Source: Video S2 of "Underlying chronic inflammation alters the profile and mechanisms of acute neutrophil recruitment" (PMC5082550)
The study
The authors cauterise the main vessels supplying the mouse cremaster muscle to make a chronic ischaemia model, then apply acute inflammatory stimuli and compare neutrophil responses with those in sham-operated tissue.

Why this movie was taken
To follow neutrophils and blood vessels together in a living tissue 7 days after surgery (post-ischaemic). The mouse is LysM-GFP, in which neutrophils carry GFP. Vessels are labelled with an antibody against PECAM-1, an endothelial marker. The tissue was exteriorised, stimulated with topical leukotriene B4 (LTB4, 100 nM) and imaged by intravital confocal microscopy at 3 min intervals. Single panel on a pale grey background; the caption gives no colour key, but red appears to be PECAM-1 and blue the GFP neutrophils, with purple where they overlap. No clock or scale bar is visible, and some frames are duplicates.

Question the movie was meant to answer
After LTB4, where are neutrophils relative to the different vessels, and does this change over time?

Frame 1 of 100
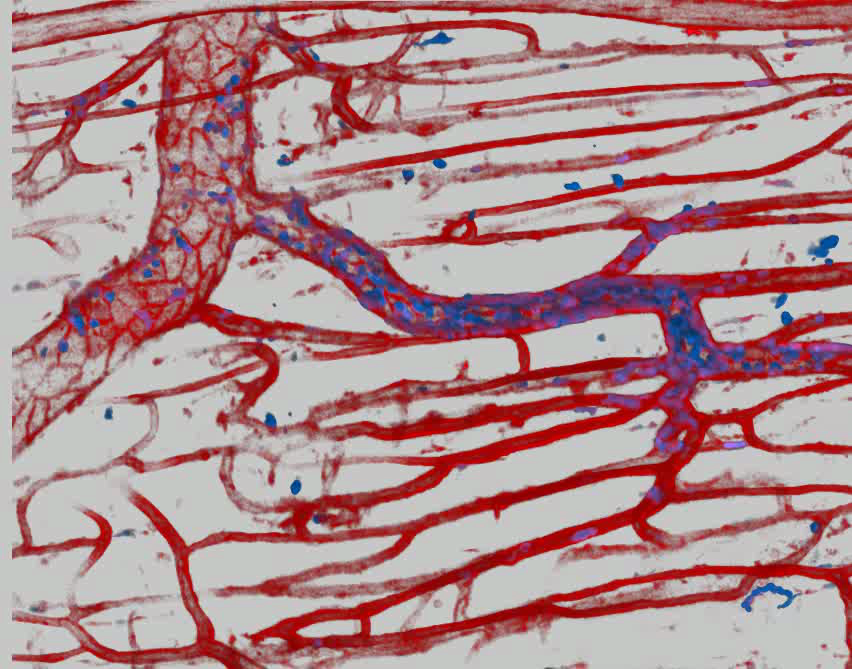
This is living cremaster muscle, in which capillaries run parallel to unlabelled muscle fibres and drain into venules. PECAM-1, concentrated at endothelial junctions, outlines the vessels; in the widest one it draws a mosaic of broad, polygonal endothelial cells, which suggests a collecting venule. The branched vessel joining it looks like a smaller, postcapillary venule fed by capillaries.

In other acute inflammation models, neutrophils roll, arrest through integrins, crawl and cross the wall mainly in postcapillary venules. LTB4 acts on the neutrophil receptor BLT1, promoting adhesion and migration into the tissue. The experiment asks whether that still happens, and from which vessels, seven days after the main supply was cauterised.

Neutrophils are already very unevenly distributed. They crowd the smaller venule and its branch points, while the wide venule holds scattered cells and most capillaries few. Their overlap with PECAM-1 fits cells in the lumen or against the wall, but a projected view cannot separate these. Only a few GFP cells lie between vessels; these may have emigrated, although LysM also marks some monocytes and macrophages, a possible identity for the elongated, branched cell. The crowding could reflect strong adhesion, slow flow or both, and one frame cannot show whether LTB4 caused it.

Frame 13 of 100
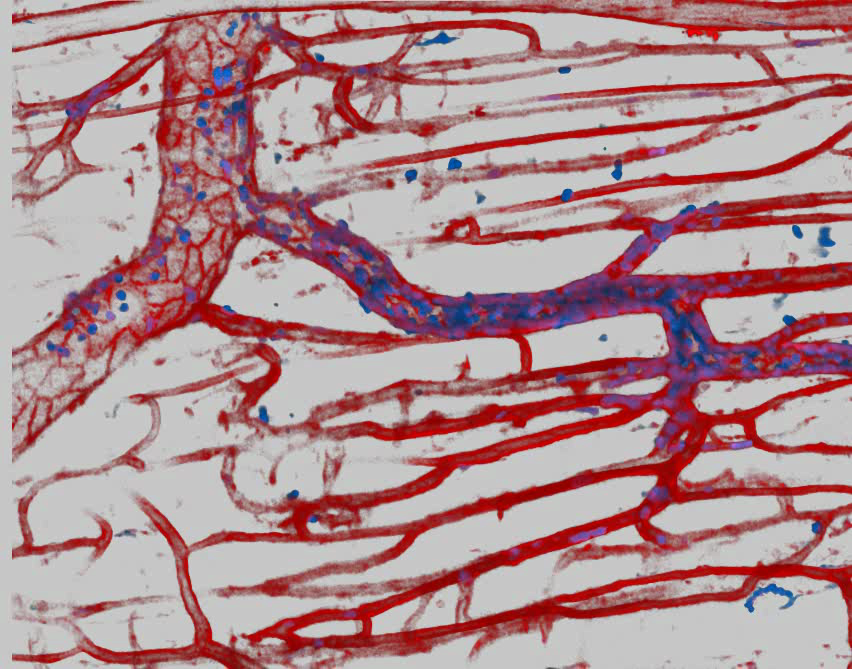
Neutrophils are being retained in the smaller venule while individual cells rearrange along its wall. The vessel and its branch points stay packed, so the crowding persists rather than being washed through. Near the mouth of this venule, a dense cluster beside a side branch has dispersed, and one or two GFP cells now bulge from the outline at the bend. They could be adherent cells spreading or crawling, or cells breaching the endothelium or collecting just outside it; a projection cannot tell which.

The wide venule has changed its occupants more. Additional cells line the wall upstream of the junction, consistent with arrest there or with transient passage. Below the junction part of the near endothelial wall has dropped out of the imaged depth, so the cells grouped there may simply have been uncovered.

Between vessels, several GFP cells have shifted position and a loose extravascular group has broken up, so motile cells were already in the tissue. The branched cell barely moves, which is weakly consistent with a resident macrophage. Extravascular numbers have not clearly risen, so there is no evidence yet of substantial emigration. Only one acquisition step, nominally 3 min, separates this view from the first.

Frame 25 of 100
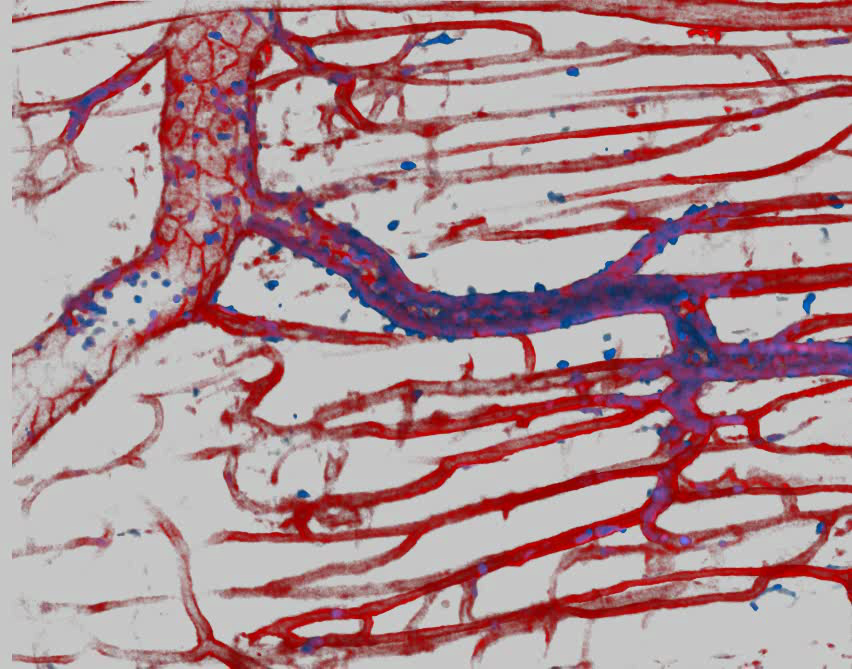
Neutrophils now appear to be leaving the smaller venule, although most remain associated with it. GFP cells bulge all along both margins, from near the junction through the bend and into the side branch, and a few sit clear of the wall. On the way, a cell beside the bend was drawn out with a thin tail, the shape of a migrating neutrophil. This builds stepwise and persists, so it strengthens the case for breaching over adhesion alone. Probably LTB4 keeps the cells adherent and motile until they cross the endothelium, and many then linger around the vessel.

GFP also fills the venule more continuously, so recruitment seems to match or exceed exit. The wide venule still holds separate cells with few beside it, despite sharing the stimulus, so local adhesion or flow probably matters.

The branched cell and a capillary over the wide venule have faded, probably through a depth shift, which could also expose or hide neutrophils.

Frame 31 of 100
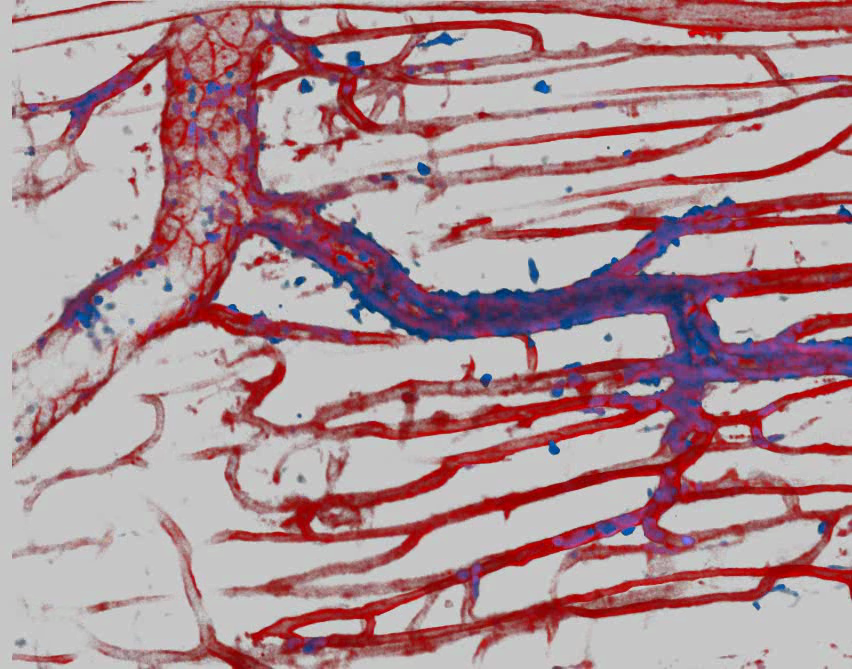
Neutrophils continue to shift toward the outside of the smaller venule. The bulges seen earlier have merged into a thicker, nearly continuous rim of GFP around the bend, and one pointed cell now protrudes into the tissue from the bend's outer side. This fits cells collecting just outside the endothelium, where, in other cremaster studies, neutrophils often crawl along pericytes for about 20 min before leaving the wall (PMC9672103). The projection still cannot prove which layer they occupy. The PECAM-1 outline remains continuous, so exit does not visibly disrupt the vessel.

In the wide venule, the loose scatter beyond the junction gives way to a compact cluster at one wall. The near endothelium of this stretch is still missing from the imaged depth, so only part of its cells is in view, and neither washout nor new adhesion there can be judged.

More GFP cells also fill a narrow, capillary-sized vessel feeding the venule, mostly in single file within its outline. Between vessels, an elongated cell appears above the venule and others change position, consistent with interstitial migration, but their number rises little. Most recruited cells therefore still stay close to the venule.

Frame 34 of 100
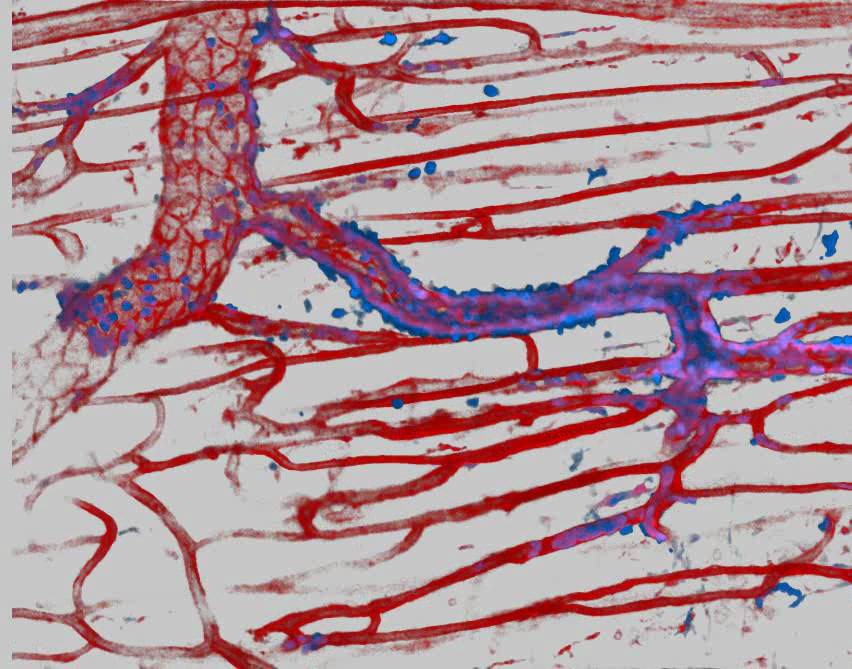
The smaller venule still holds most of the neutrophils, now as a beaded rim of individual GFP cells around the bend and along its upper branch. Persistence of that rim supports cells accumulating around the wall rather than rapidly dispersing into the muscle, although a change in imaged depth or display at this step makes individual cells brighter and the rim look fuller.

The wide venule shows many separate, rounded cells below the junction. Its near endothelial mosaic and several capillaries reappear at the same step, while deeper vessels elsewhere are lost, so these cells may well have been there already and cannot be counted as newly adherent. Above the junction, a few GFP cells bulge from the outer face of the wall nearest the smaller venule, the first such hint for this vessel.

Plump GFP cells still fill one small feeding vessel in single file, probably slowed or lodged in its narrow lumen, and one or two now bulge from its outline. Between vessels, free cells occupy different positions, including an irregular, branched one consistent with crawling, while an elongated cell near the upper capillaries stays put. The interstitium remains sparsely populated, so extensive migration away from the venule is not yet evident.

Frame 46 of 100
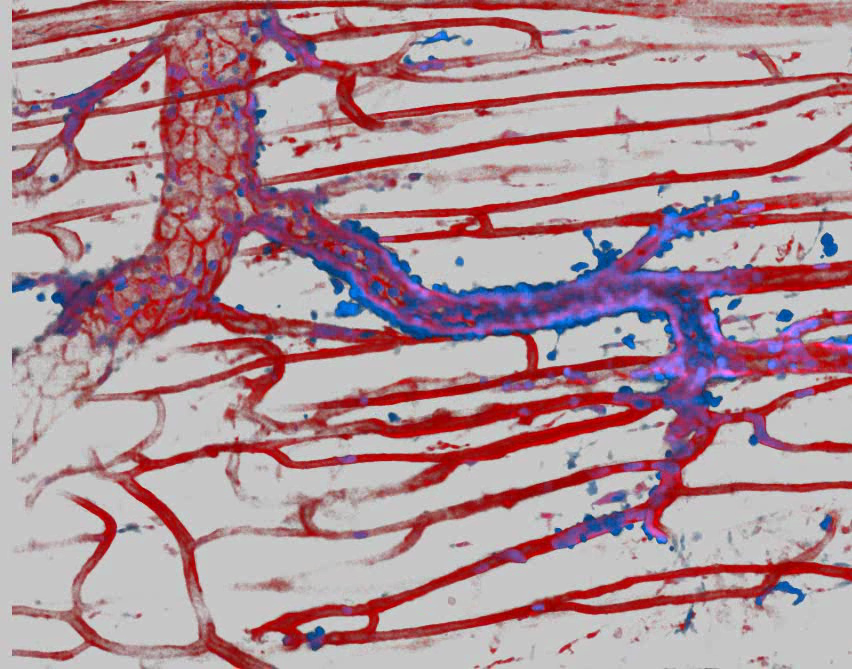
Neutrophils are now detaching from the smaller venule, the clearest evidence so far that part of its rim lies outside the endothelium. Below the straight segment, one cell first bulges from the wall, then sits in the tissue still tethered by a long, thin tail. A similar stalked cell extends from a growing cluster at the upper side branch. In other inflamed vessels, emigrating neutrophils stretch an adhesive rear, the uropod, before letting go (PMC10431918); that is probably happening here. Other cells stand clear beside the bend and in the gap below.

The small feeding vessel now has cells beaded along its outside, so those I read as lodged in single file may also have been crossing or already perivascular.

The wide venule shows somewhat fewer distinct cells below the junction. Along its wall above the junction, on the side facing the smaller venule, a row of GFP cells stays bulging outward through successive views and one cell briefly stands clear. Crossing has therefore probably begun here too, on a much smaller scale. Several free cells in the upper muscle moved and then disappeared, perhaps by leaving the imaged depth. Emigration remains concentrated around small venules, where most cells still linger.

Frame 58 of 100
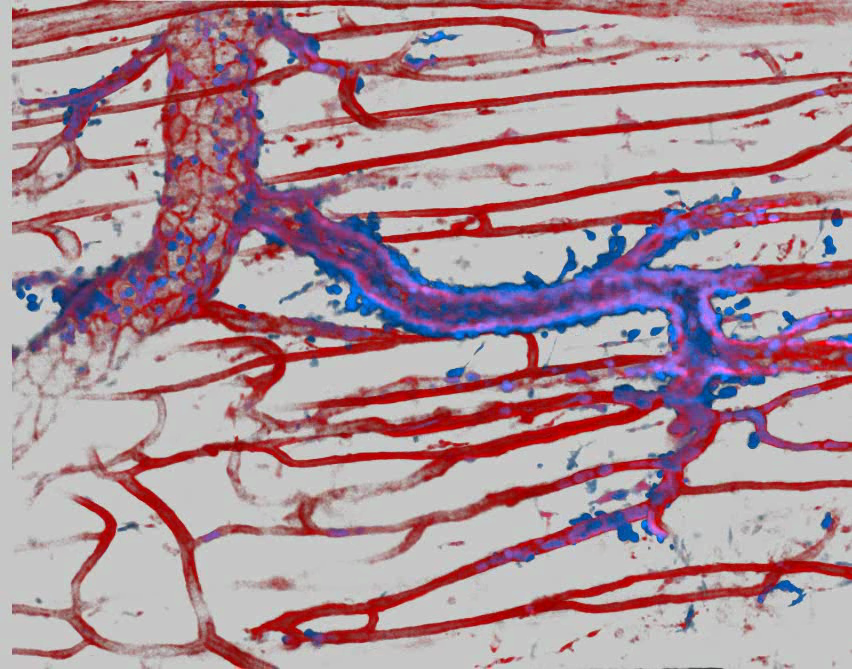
Neutrophils are now leaving the smaller venule one after another, and the exit sites recur along the same stretches. The tethered cell below the straight segment travelled to the neighbouring capillary while its tail thinned to a thread. A second cell then emerged nearby, trailed its own tail and moved deeper into the gap. Faint threads linger after the cell bodies move on, probably stretched uropods or membrane left behind. This supports rear detachment as a slow step in exit, as in other inflamed venules (PMC10431918).

At the upper side branch, the stalked cluster fanned into several elongated cells that stayed beside the wall, and the rim around the bend has loosened into a fringe. The venule remains packed, so supply continues.

Cells also spread beside small tributaries of the wide venule, including a few now free in the tissue. The wide venule shows more rounded cells below the junction, largely in the latest view. The row of cells outside its wall above the junction persists and grows slowly, and small stalked cells stand off the opposite wall, so some are probably crossing there. Small venules still dominate emigration.

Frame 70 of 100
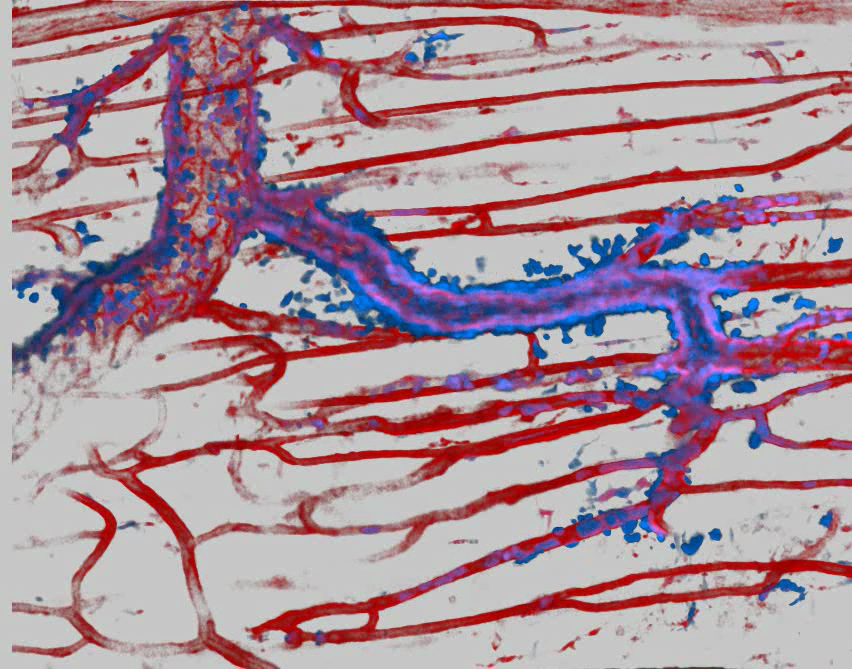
The wide venule is now filling with neutrophils and widening a response that had been confined to part of its wall. Over successive views, rounded cells become several times denser across its endothelial mosaic, a gradual build-up that a single depth shift would not give. The row of cells outside the wall above the junction thickens, the outer wall below the junction gains a dense GFP rim, and a small group lies free in the tissue beside the opposite wall. Some cells are probably crossing here, although nearby tributaries could supply the free ones.

The smaller venule is releasing cells in greater numbers. On the outer side of the bend, in the pocket between the two venules, a clustered fringe breaks up into about a dozen separate, often elongated cells, while others gather above and below the straight segment. Dispersal from the wall is thus catching up with exit, yet the lumen and rim remain packed, so recruitment continues. GFP cells also become more numerous along the capillaries below, inside or against them. Even so, most muscle farther from venules remains sparsely populated.

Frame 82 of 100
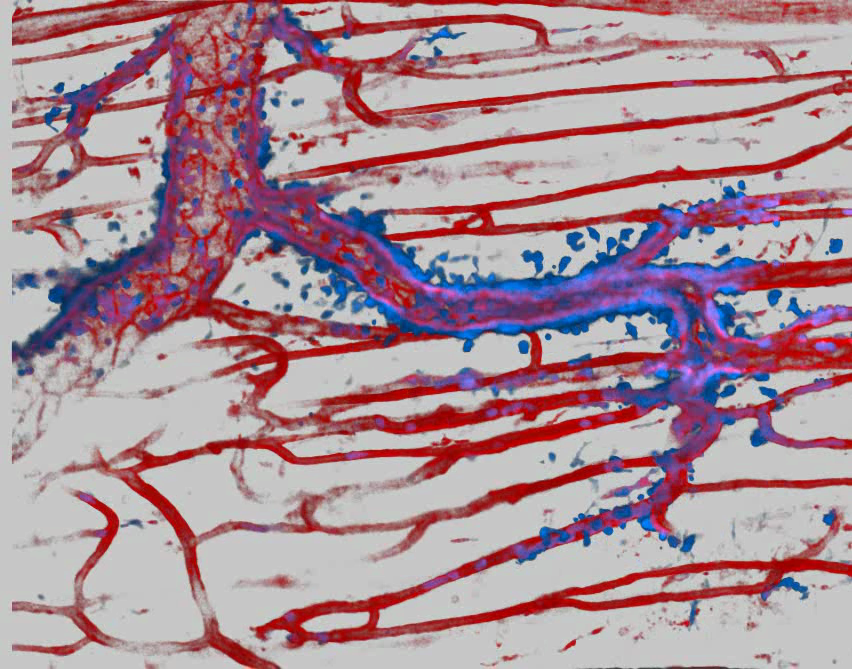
Neutrophils are shifting from the vessel lumen toward the tissue. Inside the smaller venule, GFP thins between the junction and the bend, exposing the endothelial mosaic. The clearing starts as a small patch, then extends along the bend, and the short connecting segment upstream also partly clears late. Exit, probably with some washout, now seems to outpace new adhesion along these stretches. A depth or display change could contribute, but the outer rim stays dense.

Around the same vessel, the fringe on the outer side of the bend spreads into separate, irregularly shaped cells, and in the latest view a loose row lifts from the inner side too. Below the straight segment, one group disperses toward the capillary before new cells bulge from the wall, so release continues in successive waves.

The wide venule shows the same shift. Above the junction, cells on its mosaic thin out to less than half their recent peak, while its outer rim stays thick and more free cells appear beside both walls, strengthening the case for delayed crossing there. Yet distant muscle stays sparse: most emigrated cells still remain perivenular.

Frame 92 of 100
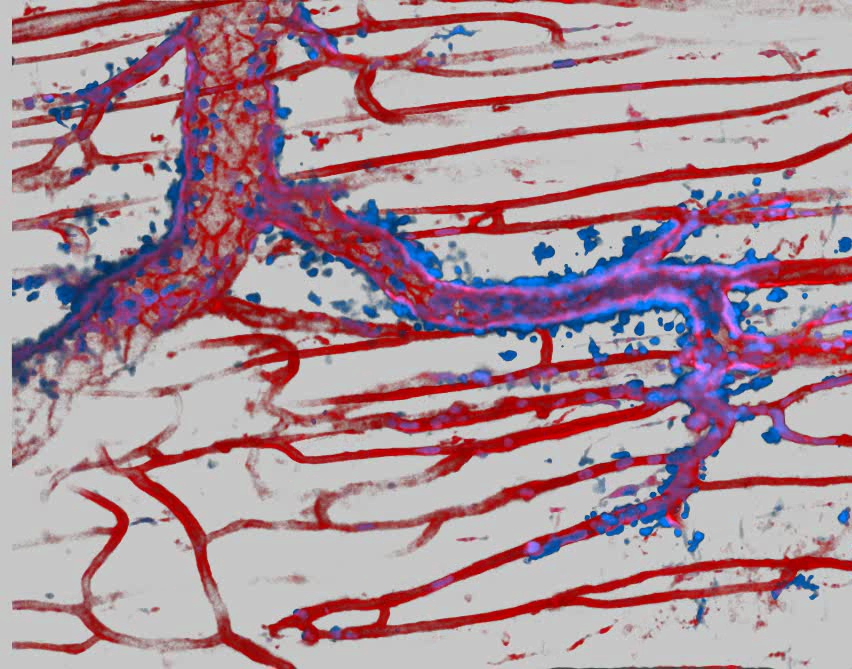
Neutrophils continue to empty from the lumen into the perivenular tissue, but the cells outside are spreading only slowly. In the smaller venule, the cleared stretch between junction and bend shows more of its endothelial mosaic, and the straight segment is thinning too, while separate GFP cells sit on both sides and the rim persists further along. The clearing has now held through successive views, which favours real loss of luminal cells over display flicker.

Near the base of the upper side branch, several neutrophils stand off the wall on long, thin stalks. Over the next views the stalks shorten or disappear and the wall carries a dense cluster again, so these cells may have drawn back, moved along the wall or left the imaged depth; release is not evident. The irregular cells already free beside them change outline but hardly travel. LTB4 was applied across the tissue, so a weak directional gradient, or local cues around the wall, may be keeping them close.

Beside the wide venule, the rim loosens in places and discrete cells lie just outside. Rounded cells on its mosaic become somewhat more numerous again over the last two steps, though the whole field shifted at the latest one, so new arrest is uncertain.

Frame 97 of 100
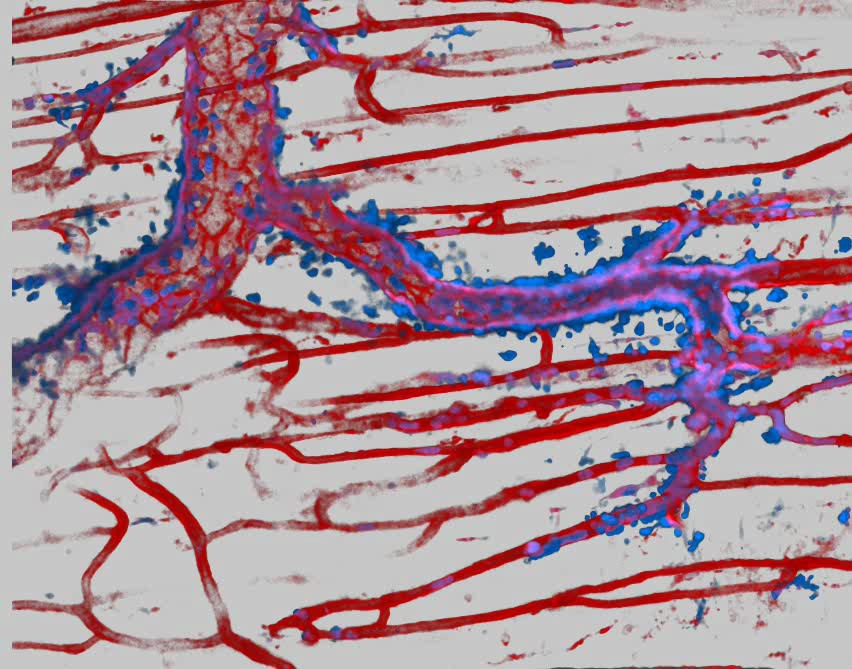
The neutrophils and vessels show no visible change over this interval. Even the free, irregular cells beside the upper side branch, which should crawl at least slightly within 3 minutes, keep the same shapes and positions. These views are therefore most likely repeats of one time point, not evidence that migration has stopped, and they cannot test whether the new rounded cells on the wide venule are stably arrested.

The distribution as it stands answers much of the movie's question. Neutrophils remain concentrated in and around the smaller venule and its branches, with a partly cleared lumen near the junction and a broad perivenular population. The wide venule carries a later, looser rim, while most capillaries and distant muscle hold few cells. Post-ischaemic venules can thus still support neutrophil exit, but dispersal beyond them stays limited. Without the sham tissue, this movie alone cannot say whether that pattern is altered by ischaemia.

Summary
In post-ischaemic cremaster muscle, neutrophils adhered in venules, crossed or gathered around their walls, and then mostly stayed nearby. The file holds 23 distinct views among repeats, so at one per 3 min it spans about 66 min.

At frame 1, neutrophils already crowded the smaller venule and its branch points, while the wide venule held scattered cells and most capillaries few. One cell trailed a thin tail from the smaller venule at frame 18, and by frames 25–31 a thick rim surrounded it. LTB4, acting through BLT1, is known to promote such adhesion and migration. By frames 46–58, more tethered cells drew out tails and came free, the clearest sign of exit. The wide venule gained a few cells outside one wall from frame 34, then filled and built broad rims by frame 70. By frames 82–92, GFP had thinned inside part of the smaller venule and, by frame 82, on the wide venule's mosaic, while more cells lay outside. At frame 97, cells remained mainly perivenular and distant muscle sparse. PECAM-1 outlines stayed continuous.

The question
Partly answered. Neutrophils began mainly within or against the smaller venule (frame 1), surrounded it (frame 31), then appeared in adjacent tissue (frames 46–82). The wide venule followed later and less (frames 34–82). A narrow, capillary-sized feeding vessel filled with cells and then gained them along its outside (frames 14–58), but most capillaries stayed sparsely occupied.

The redistribution is clear. The exact layer is not, because the view is projected and no pericyte or basement membrane marker is present; the depth or display change at frame 34 also affects counts. Vessel types are inferred from shape. In the companion sham movie, neutrophils also pack venule segments, exit and mostly hug them after a similar time, then spread further by about 132 min. That differs in recruitment pattern, with focal patches rather than a fully lined trunk, but it is one tissue each with different vessels. Without a pre-LTB4 period, neither LTB4 nor ischaemia can be assigned as the cause.

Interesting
First, emigrated neutrophils linger beside venules (frames 58–97); two irregular groups by the upper side branch barely travel from about frame 81 to 92. Pericytes, matrix or perivascular macrophages may retain them, or uniformly applied LTB4 may give little direction. Confidence is high for the distribution, low for the cause; the sham movie suggests that lingering at this stage is not specific to ischaemia. Track cells with pericyte and laminin labels, and compare a local LTB4 source with BLT1 blockade.

Second, cells on thin stalks leave fading threads (frames 46–64), but not every stalk ends in release (frames 84–92). Slow uropod release could limit exit, and the threads could be shed membrane. PECAM-1 itself promotes uropod detachment (PMC10431918), so the labelling antibody could matter. Confidence is moderate, since 3 min sampling is coarse. Use faster, higher-resolution imaging with a membrane label, a different vessel label, and integrin blockade.

Third, recruitment differs between connected vessels: the smaller venule fills first, the wide one later, and one capillary-sized vessel loads and probably releases cells (frames 14–70). Capillaries usually support little adhesion (PMC5438556). Local shear, adhesion molecules or altered post-ischaemic vessel identity could explain this. Confidence is moderate. Measure flow, ICAM-1, P-selectin and a venular marker vessel by vessel, with sham controls.

